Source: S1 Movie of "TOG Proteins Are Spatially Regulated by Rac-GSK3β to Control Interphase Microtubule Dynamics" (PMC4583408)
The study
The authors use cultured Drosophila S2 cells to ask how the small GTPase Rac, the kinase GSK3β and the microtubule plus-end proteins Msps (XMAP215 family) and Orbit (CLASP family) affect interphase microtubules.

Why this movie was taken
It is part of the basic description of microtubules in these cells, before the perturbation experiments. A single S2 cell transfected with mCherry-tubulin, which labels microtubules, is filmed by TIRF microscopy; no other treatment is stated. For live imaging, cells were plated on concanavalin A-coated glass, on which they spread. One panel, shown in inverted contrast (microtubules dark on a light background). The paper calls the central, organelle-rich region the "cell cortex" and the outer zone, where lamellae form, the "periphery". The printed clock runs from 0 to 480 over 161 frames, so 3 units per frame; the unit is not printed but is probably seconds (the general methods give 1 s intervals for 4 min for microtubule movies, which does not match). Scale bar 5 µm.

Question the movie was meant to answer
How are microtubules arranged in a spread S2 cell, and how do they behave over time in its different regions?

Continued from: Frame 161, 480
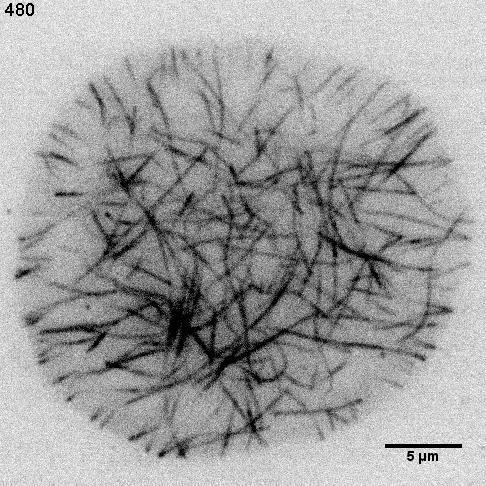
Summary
This S2 cell keeps a stable microtubule pattern while reworking the filaments that form it. Throughout 0–480, the organelle-rich centre holds a crossed, curved network without one dominant aster, and the periphery holds sparser, mostly radial microtubules. Central microtubules bow, curl and straighten: a bundle bowed by 135 straightens by 150, and a loop at 273 opens into an arch. Such load probably comes from kinesin-1 sliding against crosslinks, or from growth against obstacles; kinesin-1 does slide microtubules in S2 cells (PMC7021487). Bundles also zip and splay (60–72, 288–312). From about 207, a lower-left concentration holds the densest polymer, repeatedly sends it outward (249–264, 420–438), loosens and re-forms; a dense node there persists from about 384 to the end. Peripheral filaments extend one end at a time (57–78, 162–171, 396–414), shorten (339–351), or turn along the edge (171–207), yet emptied sectors refill (162–189, 387–417). The cell outline changes little, so the pattern outlasts its members, probably through dynamic instability combined with motor transport and crosslinking.

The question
The movie answers arrangement clearly and behaviour partly. Frames 0, 135, 234, 360 and 480 all show a tangled centre and a mostly radial fringe. Centrally, microtubules visibly bend, loop, bundle and realign (36–57, 267–288, 285–312). Peripherally, they are usually straighter, turn over locally, and sometimes stall or deflect near the margin (90–111, 171–207). Similarity between frames halves within about 25 units in the centre and 20 in the fringe, so the radial zone is no more static than the tangled one, although flicker through the TIRF layer contributes. Growth candidates run at about 7–20 µm/min, and one filament shortens at about 28 µm/min, if the clock is in seconds. Slowing near the edge would fit regional control of plus ends, but a few examples cannot establish different growth, pause or catastrophe rates. One cell, an unprinted clock unit, unmarked polarity, and TIRF's shallow depth leave growth, sliding and descent toward the glass hard to separate. Nucleation sites and the roles of Rac, GSK3β, Msps and Orbit remain untested.

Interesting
1. The lower-left store repeatedly gathers and exports polymer (207–480). It could be a motor- and crosslinker-focused hub, or a local nucleation site. I am moderately confident that it recurs, but less sure of its mechanism. Photoconverted tubulin with and without kinesin-1 RNAi would test transport; EB1 and γ-tubulin imaging, or regrowth after depolymerisation, would test nucleation.

2. Some peripheral filaments lose their inner stretch while outer rods remain (171–186, 321–324). This could mean severing or minus-end loss, creating free peripheral microtubules. Confidence is low, because lifting from the glass looks the same. Simultaneous TIRF and 3D imaging with a Patronin minus-end marker, then depletion of katanin or kinesin-13, would test it.

3. Microtubules turn at an edge that does not yield (171–207, where one travels along it; 366–411, where the turned filament later arches). The margin may be a mechanical barrier that redirects polymer. Confidence is moderate. EB1 with an actin marker, combined with local actin disruption, could distinguish growth-driven deflection from motor pushing or overlap.

